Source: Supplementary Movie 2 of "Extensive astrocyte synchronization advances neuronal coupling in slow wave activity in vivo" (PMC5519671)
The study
The authors use a transgenic rat line carrying the calcium sensor GCaMP2 under the CAG promoter to image astrocytes and neurons, and ask how astrocyte networks relate to slow wave activity in the brain. Before imaging live animals, they test the sensor in cultured brain slices.

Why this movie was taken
It is part of the in vitro test of the sensor. It shows an organotypic hippocampal slice, cut from a 6-day-old transgenic rat and kept in culture, perfused with artificial cerebrospinal fluid and given 100 µM glutamate through the bath. Green is GCaMP2 fluorescence, brighter when intracellular calcium rises. In this line GCaMP2 is found in astrocytes and interneurons, but not in pyramidal cells; no second marker in this movie tells the cell types apart. Single panel, 351 frames, taken on a confocal or two-photon microscope (which one is not stated) with a 40× objective. Scale bar 50 µm. The frame interval and the moment glutamate is added are not stated, and no clock is printed.

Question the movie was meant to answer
Does GCaMP2 fluorescence change when glutamate is applied, and if so, in which parts of the cells and with what time course?

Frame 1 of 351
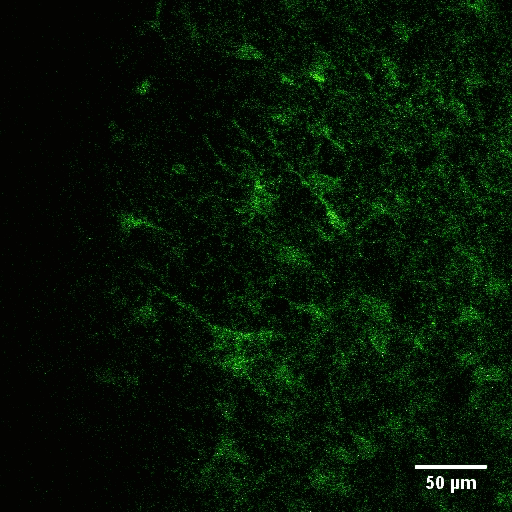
This cultured hippocampal slice keeps astrocytes and neurons in a connected tissue, but only astrocytes and interneurons carry GCaMP2, so pyramidal cells can affect the signal only through their effects on labelled neighbours. Normally, astrocytes take up synaptic glutamate through transporters. From other work, glutamate also acts on their metabotropic receptors, especially mGluR5 in young tissue, and releases calcium from the endoplasmic reticulum through IP3. In interneurons, it opens AMPA, kainate and NMDA receptors, and the depolarization admits more calcium through voltage-gated channels. Bath glutamate should reach many cells at once, bypassing synapses, and the test is whether somata, processes or both respond, and for how long.

At present the labelled cells look close to rest: GCaMP2 is weak in scattered somata and a few long processes, with a faint haze between them that probably comes from fine astrocytic and interneuronal branches. The somewhat brighter cells may simply hold more sensor, since one frame cannot separate expression from calcium. A branched cell with a fuzzy surround suggests an astrocyte, and elongated cells with a long process could be interneurons or polarized glia, but shape alone does not settle it. The signal fades to nothing on one side, probably where the tissue ends or leaves the focal plane.

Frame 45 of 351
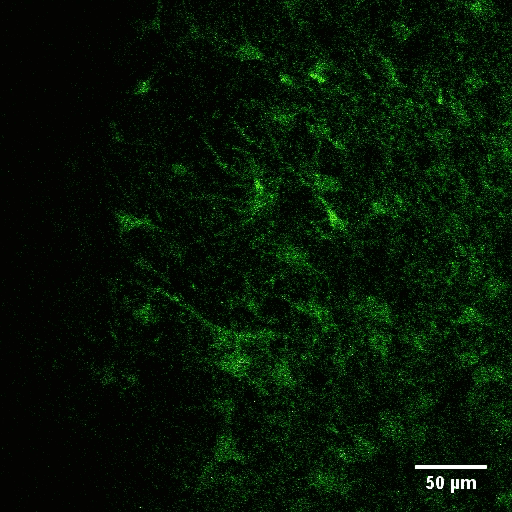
The labelled cells are still at rest, with no calcium rise that stands out from frame-to-frame flicker, either in single cells or across the network. The somata and long processes keep nearly the same GCaMP2 level, and the haze of fine branches between them does not brighten. Some thin branches around the astrocyte-like cell come and go in clarity, which noise or slight focus drift would explain as well as calcium would.

Resting cytosolic calcium is normally held low by pumps in the plasma membrane and endoplasmic reticulum. Glutamate has probably not yet reached effective levels here, so this stretch can serve as the baseline. The same few cells stay brighter throughout, which argues against brief transients caught by chance and fits higher sensor content, or steadily higher calcium. Small spontaneous events in fine astrocytic processes are not excluded, because GCaMP2 is dim at resting calcium and the signal is noisy.

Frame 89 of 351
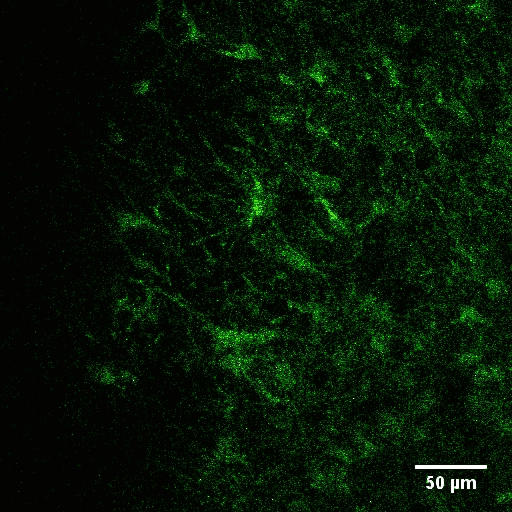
The labelled cells rest until about frame 82, and then a calcium response begins at the slice margin. Thin branches beside the marginal somata light up one after another from 82 to 86, a short process above the astrocyte-like cell flares at 87, and by 89 the astrocyte-like cell, a process-bearing cell near the upper margin and a tuft of fine branches near the margin are all brighter. Each rise is brief, so a branch lit in one frame is often dim a few frames later, which makes one set of structures seem to replace another.

Structures stay in place to within a micrometre and nothing comparable happens in the first 80 frames, so these are probably calcium events and not new branches drifting into focus. A slow dimming of the whole field by about a tenth near frame 60, which recovers, looks instead like a small depth or illumination change. Starting in fine processes at the tissue edge fits bath glutamate reaching the edge first and releasing calcium there, probably through mGluR5 and IP3, though receptor-gated entry in interneurons could contribute. Most deeper somata have not yet responded.

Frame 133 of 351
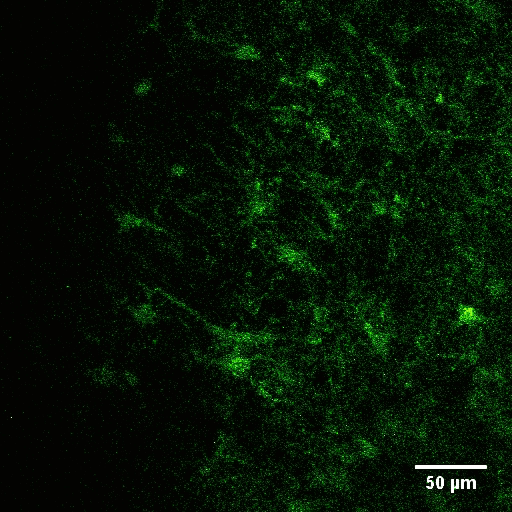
The labelled cells now respond across the whole slice, within about 20 frames of the first marginal branches. The onset moves inward: structures near the margin respond at about 90 to 93, the rounded soma and the long process at 94 to 96, and a soma some 250 µm in from the margin at 101. The haze of fine branches brightens by about a tenth and peaks at 101, so many small processes join in. Glutamate spreading from the bath into the tissue would produce this order, though its arrival is unmarked.

Many cells oscillate from the outset. An outer soma near the margin peaks at 93, 100, 107, 115 and 124, the broad central soma at 91, 97, 104 and 114, and the rounded soma at 96, 103, 110 and 124, so the intervals start near 7 frames and lengthen. The broad soma then settles on a raised plateau, a soma near the upper margin decays over about 30 frames after two peaks, and the deep soma flashes singly at 102, 121 and 133. In cultured astrocytes, mGluR5 activation gives both oscillations and peak-plateau responses (PMC10886878). IP3-driven release with SERCA reuptake fits the cycling, but interneurons are not excluded. By 130 few structures are active.

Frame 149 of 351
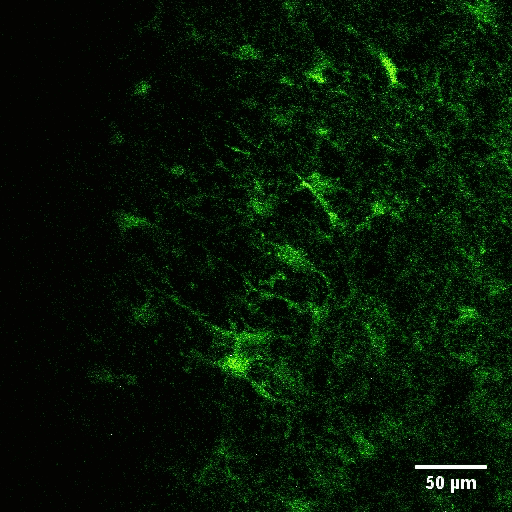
The labelled cells keep producing calcium transients, and activity rebuilds after the lull near 130. The rounded soma peaks at about 136, stays near its surroundings from 140 to 147 and rises again at 149 together with its adjoining process, so its interval is now about 15 frames instead of 7. The outer soma near the margin fires at 135 and 146. A branched process nearby is also clear at 136 to 137, weak by 146 and clear again at 149; it may be coupled to the rounded soma or simply have a similar rhythm. Elsewhere an elongated cell near the upper margin and a thin process brighten sharply between 146 and 149, while the deep soma bright at 133 has faded.

Such cycles fit IP3-driven release and SERCA reuptake, with each round needing longer for store refilling or IP3-receptor recovery, probably under continuing glutamate, though bursts of interneuron firing could look similar. Marginal somata and the broad central soma vary much less, which argues against focus drift as the main cause, but small depth shifts could still affect the thin branches.

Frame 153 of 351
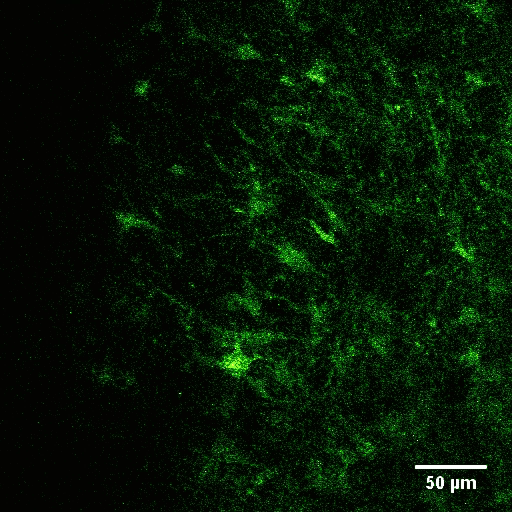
The labelled cells remain active but out of step. The elongated cell near the upper margin loses its high GCaMP2 signal by frame 150 and stays dim through 153, as expected if a brief calcium rise has been cleared by pumps and SERCA. The nearby thin process is also back near its resting level by 151, while a short process beside it becomes bright at 152 and 153. That short process lit in the same place at 131 and 142, so this is probably another local calcium rise and not a branch entering the focal plane.

The rounded soma drops at 150 and is bright again from 151 to 153. The whole field dims for that single frame, the broad central soma included, so the dip is an imaging or depth jump and the soma is in one transient that began near 149. Its low stretch from 140 to 147 was different, since it lasted many frames while the broad soma held its level, so repeated release in the rounded cell stands. Its brightness alongside the fading of neighbouring branches fits cell-specific calcium control, with no synchronous network rise.

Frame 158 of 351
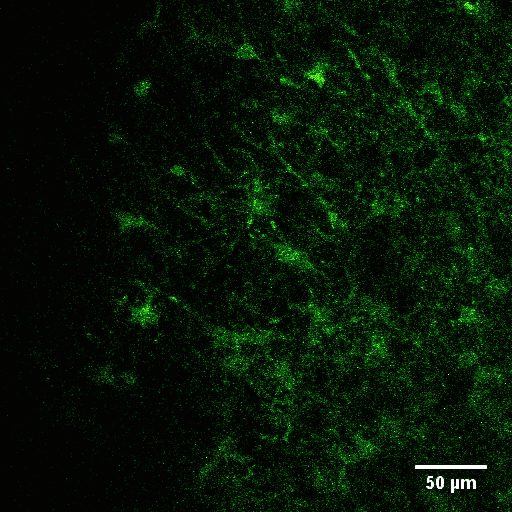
Calcium activity now appears in neighbouring structures one after another, although separate rhythms explain it as well as spread does. The rounded soma, bright at 153, falls to near its surroundings by 156. As it declines, a thin process running from the band above it toward the slice margin brightens, most clearly at 156. The outer soma near the far end of that process rises at 156 and, with short branches, is bright by 158, when only a spot of the process remains bright. This order resembles an outward wave over roughly 70 µm, as IP3 passing through gap junctions or ATP signalling could produce. However, the outer soma has been firing every 11 to 12 frames, at 135, 146 and now 158, and at 135 it was slightly ahead of the rounded soma, so it was due to fire anyway.

A second process brightens in one segment at 155, along most of its length by 157, and fades at 158, while beaded signal appears below the astrocyte-like cell. The broad central soma stays steady, so a general depth shift is unlikely, although thin branches could still move through focus.

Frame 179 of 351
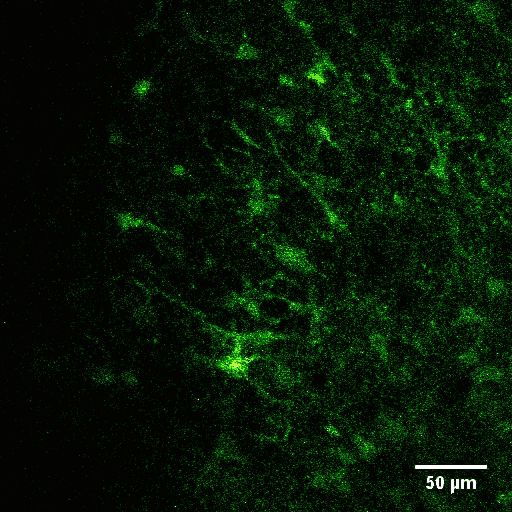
Calcium signalling continues as repeated, cell-specific transients instead of one lasting rise. A branched soma below the steady broad one flares with its processes at frame 165 and is near baseline by 169. A cell toward the slice interior peaks at 161, dims, then rises again at 174 to 175 with a short process before fading by 179. The rounded soma, low after 155, makes a small rise at about 169 and is very bright with its branches at 179. This fits IP3-driven release with store refilling under probable continued glutamate, though interneuron firing remains possible.

The outer soma fires at 171, about 13 frames after its last transient, when the rounded soma shows only its small rise. The process between them stands out at 161, when the rounded soma is dim and the outer one is fading. At 179 the rounded soma is bright while the outer one is at baseline. Each of these neighbours therefore seems to keep its own rhythm, which weakens the case for a wave passing outward. Other long processes light in beads or stretches around 169 to 172 without matching somatic flashes, suggesting local calcium handling.

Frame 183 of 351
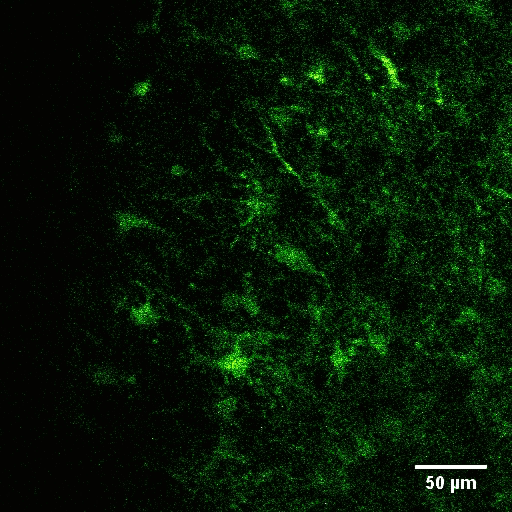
Calcium rises continue in cell after cell, each on its own schedule. The process from the rounded soma toward the margin is distinct at 179 and 180, and the outer soma near its far end, still dim at 179, brightens at 181 and stays bright with short branches at 183 as the process fades. The order matches 156 to 158, and spread by IP3 through gap junctions or by ATP would look like this. Yet the outer soma also fired at 171 without a full transient in the rounded soma, and 183 falls 12 frames later, its usual interval. Independent responses to glutamate are therefore the simpler reading.

Elsewhere, two neighbouring branched somata and a branch between them rise together from 182, and an elongated cell near the upper margin climbs to high signal by 183. A deeper branched cell fades by 181, and another cell peaks at 180 and declines by 182. One long process brightens only in its upper stretch, consistent with local calcium handling. The broad central soma stays steady, so a general depth shift is unlikely.

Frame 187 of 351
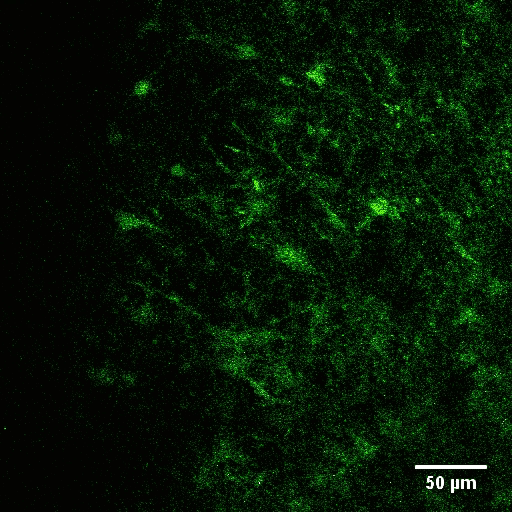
The calcium transients that peaked around 183 are now being cleared, while a different cell begins its own. The rounded soma, the outer soma and the two neighbouring branched somata fade over three or four frames to near their surroundings, and the elongated cell near the upper margin dims as well. Pumps and SERCA probably lower calcium here, with the sensor's own decay adding some lag. Deeper in the slice, a branched soma barely visible at 185 is bright with its processes by 186 and 187, so its rise is faster than the others' decline. It last fired at 174 to 175, so it too is cycling.

Some processes keep their own time. The one running toward the margin brightens afresh at 185, when the somata near both ends are already falling, so its brightening need not mean a signal passing from one soma to the other. A process below the rounded soma stays lit as that soma dims. The long process shines further inward by 185, then fades first in its upper stretch, perhaps a local wave that stops short of the inner end. The broad central soma remains steady, and responses stay asynchronous.

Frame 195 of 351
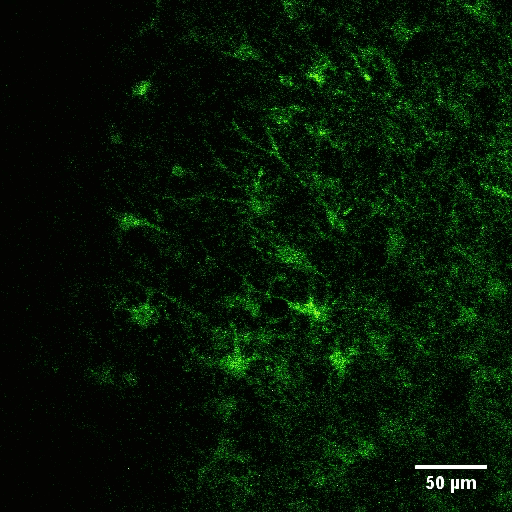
Calcium now rises in a branched cell's process before its soma, suggesting a wave travelling inward along the cell. Below the steady broad soma, fine branches curving around dark, rounded spaces (probably unlabelled pyramidal cell bodies) become distinct at frame 191. The process is lit toward the soma by 192, and the soma and proximal branch are bright at 194 and 195 as the distal branch fades. The branching suggests an astrocyte, in which IP3-driven release could spread inward and recruit the larger somatic stores, as described for hippocampal astrocytes in awake mice (PMC11089000), though dendritic entry in an interneuron could look similar.

Three other somata, roughly 40 to 120 µm away, rise by 194 to 195; above one of them, a band is bright at 191 to 192 and fades as that soma brightens. Gap junctions, ATP or shared glutamate drive could explain this clustering, but these somata cycle at different intervals, so they may also coincide by chance. The deep soma bright at 187 and 188 has faded by 191, so the cells do not rise as one.

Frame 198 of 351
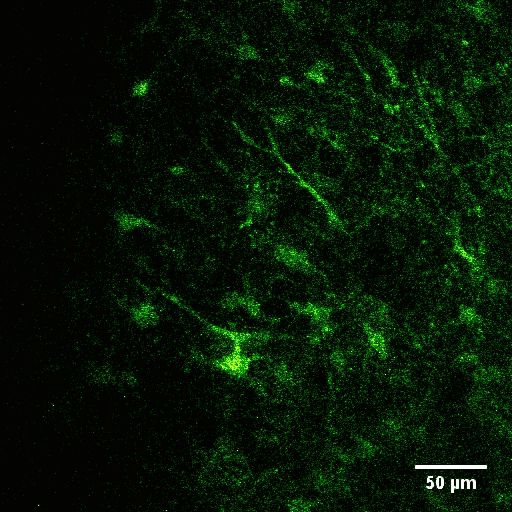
Calcium is now spreading along processes as well as rising in somata. In the long process pointing inward, GCaMP2 brightens first in its upper stretch from frame 194 to 196, then further inward at 197, until roughly 60 µm is continuous at 198. This resembles the inward sequence at 183 to 187, now reaching the inner end, and fits a regenerative wave of IP3-driven release. The inner end was already partly bright at 195, however, so two local rises may have joined.

The rounded soma is brightest at 197 to 198, and its stalk and the process toward the margin light up most strongly at 198. The outer soma rose slightly earlier, from 193 to 194, and is only just past its peak at 198, so calcium did not pass outward from the rounded soma this time.

The branched cell below the steady broad soma fades with a nearby soma, while a neighbour about 30 µm from that soma begins its own rise: a diffuse halo at 196, then a distinct soma by 198. Fine astrocytic branches may again lead their soma, and gap junctions or ATP might have recruited this cell, but glutamate could have triggered it independently.

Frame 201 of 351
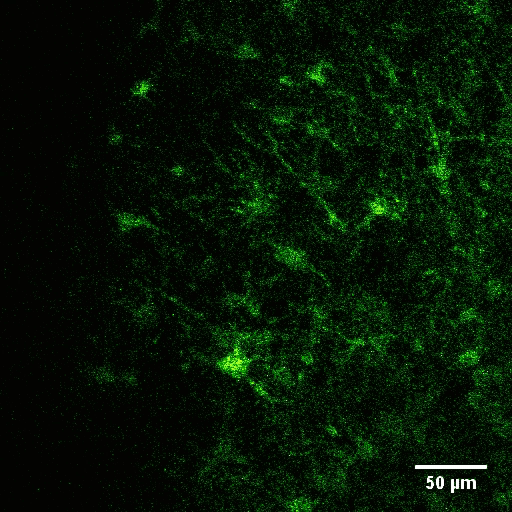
Calcium again rises in a process before its soma, now in two more cells, which strengthens the inward-wave reading. As the long process is lit to its inner tip, a short process of another cell, almost touching that tip, brightens at frame 199. Its soma, about 25 µm away, emerges at 200 and is bright at 201, while the long process fades from its upper stretch. The wave may have crossed at this contact through gap junctions or ATP. However, this soma has been firing every 13 to 14 frames, at 161, 174 and 188, so it was due now in any case. Deeper in the slice, a process lit at 198 is followed by its soma from 199 to 201.

The rounded soma stays high as its stalk and marginward process fade, and a process on its opposite side lights up from 199. The outer soma, which rose before the rounded one, dims over the same frames, as two independent rhythms would allow. The two somata near the broad central one, including the late riser at 198, drop by 199, while that broad soma stays steady.

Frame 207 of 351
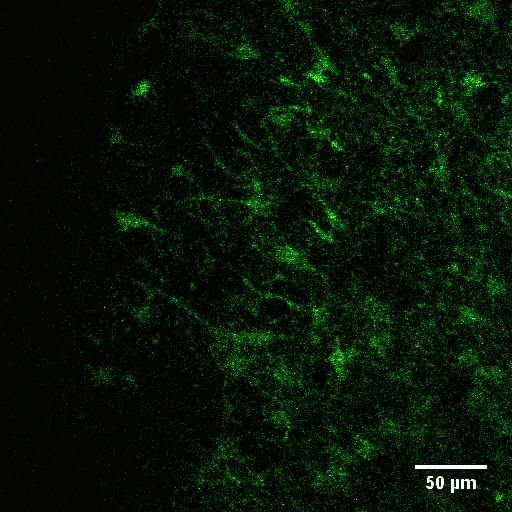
Calcium clears from two cells as a process in a third begins its next cycle. The rounded soma and its opposite process fade from frame 202 and are near their surroundings by 204. The soma near the long process's tip stays high until 204, then drops by 206, so clearance starts at different times in different cells, as separate IP3 and SERCA cycles would allow.

Below the steady broad soma, the thin process curving past dark, rounded spaces becomes clear at 205 and is continuous at 206, about 15 frames after it lit at 191. The branched soma that it led at 191 to 195 has not yet risen by 207, although the stretch near it is starting to brighten. Another branched soma, roughly 40 µm farther on, emerges faintly at 206 and is bright at 207. No continuous link joins it to the process, and it last fired near 195, so it is probably a separate cell on its own 12-frame rhythm.

The long process's inner end keeps signal after the neighbouring soma dims, and a short parallel process lights by 207, favouring local control. Deeper in the slice, a process spot peaks at 205, and a soma about 25 µm away brightens at 207. Responses remain asynchronous.

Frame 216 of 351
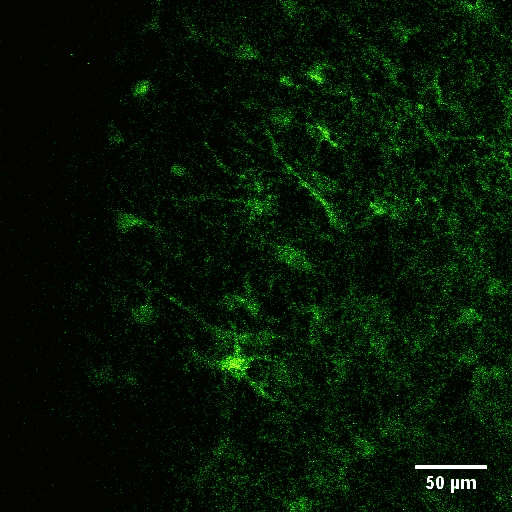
Calcium rises in the outer soma before the rounded one this time, so no fixed direction links the two. The outer soma brightens by frame 209, the process joining them and the band above the rounded soma by 210 to 211, and the rounded soma from about 215, with its branches lit and very bright at 216. Coupled cells could pass calcium either way, but the outer soma has been firing every 12 to 15 frames and the rounded one every 17 to 20, so drifting independent rhythms explain the changing order better.

The long process fills along its upper stretch by 212, and is continuous and strong at 215 to 216, an inward advance of about 40 µm in 4 to 5 frames that fits a regenerative release wave, although its inner end stayed faintly lit throughout. The soma near its tip brightens at 216 to its own 14-frame beat, so this repeat does not by itself show transfer at that contact.

Below the steady broad soma, the curving process brightens first and its soma follows at 210 to 212, fading by 216. The farther soma that lit at 206 to 207 fades by 210, after a neighbour about 30 µm away flashes at 209.

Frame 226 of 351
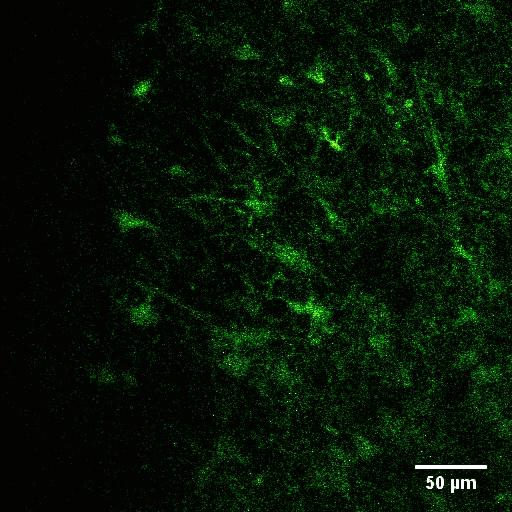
Calcium again rises in a process before its soma, in at least two cells. Below the steady broad soma, the branch curving past dark, rounded spaces is distinct at frame 221, its stretch near the soma brightens at 223, and the soma is bright from 224 to 226. The same soma peaked near 195 and 212, so it is cycling about every 16 frames, as IP3-driven release with store refilling could produce. Deeper in the slice, signal in a long process extends over 223 to 224, and a soma along it is bright at 226.

The rounded soma stays high to 221, then declines until it is near its surroundings at 226. The outer soma rises from 224 as the rounded one falls, about 15 frames after its last transient, so it is again on its own beat and the order does not show spread. The long process's upper stretch fades by 218 and the soma near its tip by 221, yet its inner end stays lit, so that local calcium, or simply sensor content, does not by itself keep the neighbour active. Responses remain asynchronous.

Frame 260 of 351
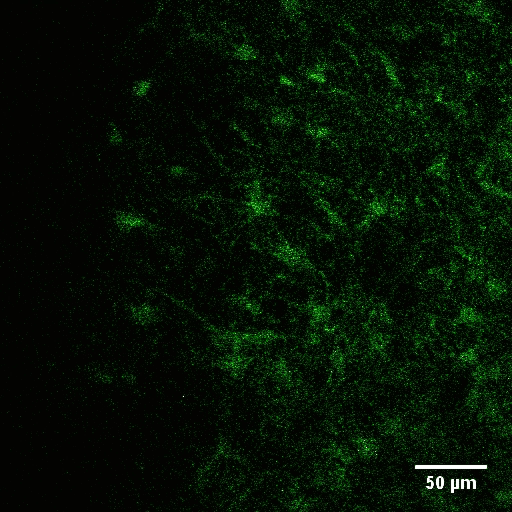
Several structures now look like calcium oscillators with their own, slowing rhythms. The long process fires along its length at frames 232 and 249, after 198 and 215 to 216, so it repeats about every 17 frames, each time from the upper stretch inward. The rounded soma is very bright with its branches at 237, still high at 243 and low by 249, about 22 frames after its last peak. Its transients now last about 8 frames, against 3 or 4 at first. Such spacing fits IP3-driven release that must wait for SERCA refilling and IP3-receptor recovery, probably under continuing glutamate.

The soma near the long process's tip peaks at 230, 246 and 261, and the first two come slightly before the process is lit to its inner end, so that firing is not what triggers it. The curving branch below the steady broad soma is bright at 254 while its soma rises only a little. In mouse hippocampal astrocytes too, some events in processes fade before reaching the soma (PMC11089000). From about 235 the whole field also loses roughly a fifth of its signal, cells that never cycled included, so the dimness at 260 partly reflects bleaching or depth as well as a waning response.

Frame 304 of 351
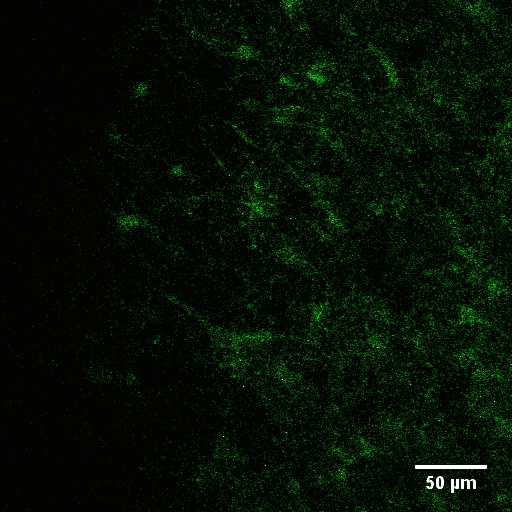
The oscillating cells fire their last regular transients in this stretch, and then activity nearly stops. The long process lights along its length at frames 267 to 271, about 20 frames after its last firing, and the outer soma beside the margin fires for the last time near 269. The soma near the long process's tip keeps its 14-frame beat at 261, 274 and 288. The rounded soma flares at 283 with its stalk and part of the marginward process, after a gap of over 40 frames. Around 285 a group of branched somata deeper than the broad soma flashes together, one of them more strongly than at any earlier time, and is dim again within two or three frames.

After about 291 no strong somatic transient remains, and only the short process above the astrocyte-like cell still fires, at 302. Receptor desensitization, glutamate washout or uptake could explain this; exhausted stores fit less well, given how strong the flash at 285 was. The field finishes dimming near 266 and then changes little, so the later loss of transients is not just bleaching or a depth shift. The broad soma's raised signal also declines through this stretch.

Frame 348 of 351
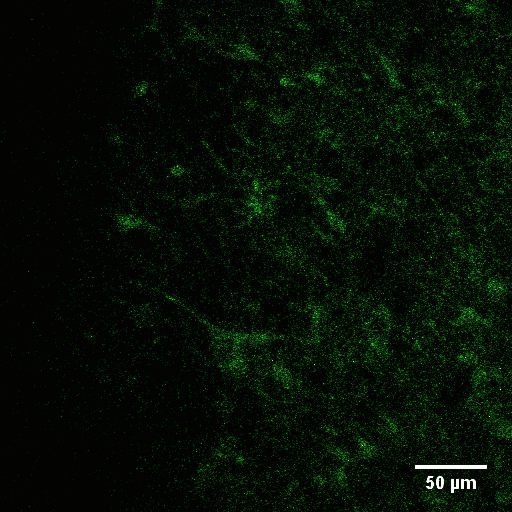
The labelled cells have quietened to sparse calcium transients, but they have not lost the ability to produce them. A soma near the upper margin rises slowly to a peak near 320 and eases back by 348. At 331 to 335, the short process above the astrocyte-like cell lights intensely over roughly 30 µm while that cell's soma does not flare, and it is faint again by 341. The branch curving below the broad central soma also fires at 331 to 332, as it did weakly near 308, without a somatic flash.

These two processes oscillated earlier, and they now fire once where they fired two or more times before, with strong rises. At least some process stores can therefore still release calcium, probably through IP3, so complete store depletion across the network is unlikely. The astrocyte-like cell and marginal somata largely hold their signal and position, so a depth shift explains little of the lull; the broad soma alone loses the last of its raised signal by about 310 and ends below its resting level. Partial receptor desensitization, glutamate uptake or washout could make release rarer. The late activity remains local and asynchronous.

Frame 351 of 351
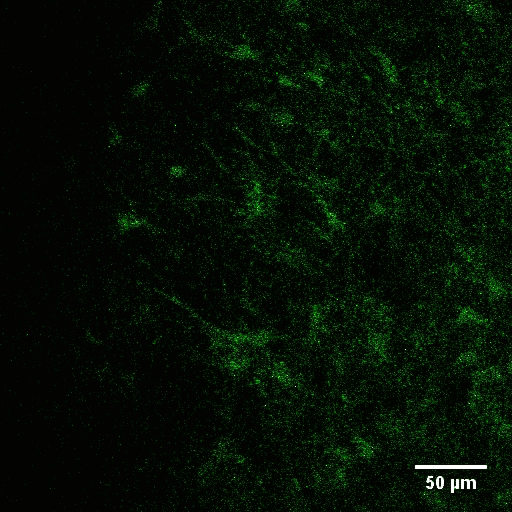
The labelled cells end the movie quiet, with no calcium transient standing out over these last frames. The broad central soma, the astrocyte-like cell and the marginal somata hold their GCaMP2 level. A few thin processes near the astrocyte-like cell and a soma above it look slightly clearer at 351, but the changes are faint and several structures sharpen together, so a small depth shift explains them as well as calcium does. With so few frames, this quiet could also be a gap between sparse events.

Over the whole movie, GCaMP2 does report calcium rises in both somata and processes. They begin at the margin near frame 82 to 89 and reach most responding structures by about 101. The transients first last about 3 frames and repeat every 7 to 8, then slow to 5 to 8 frames long every 14 to 20, and nearly cease after 291. Their asynchrony fits IP3-driven release and SERCA reuptake under each cell's own control, probably in astrocytes, though interneurons are not excluded. The quiet baseline supports glutamate as the trigger, but its unmarked arrival leaves that unproven here.

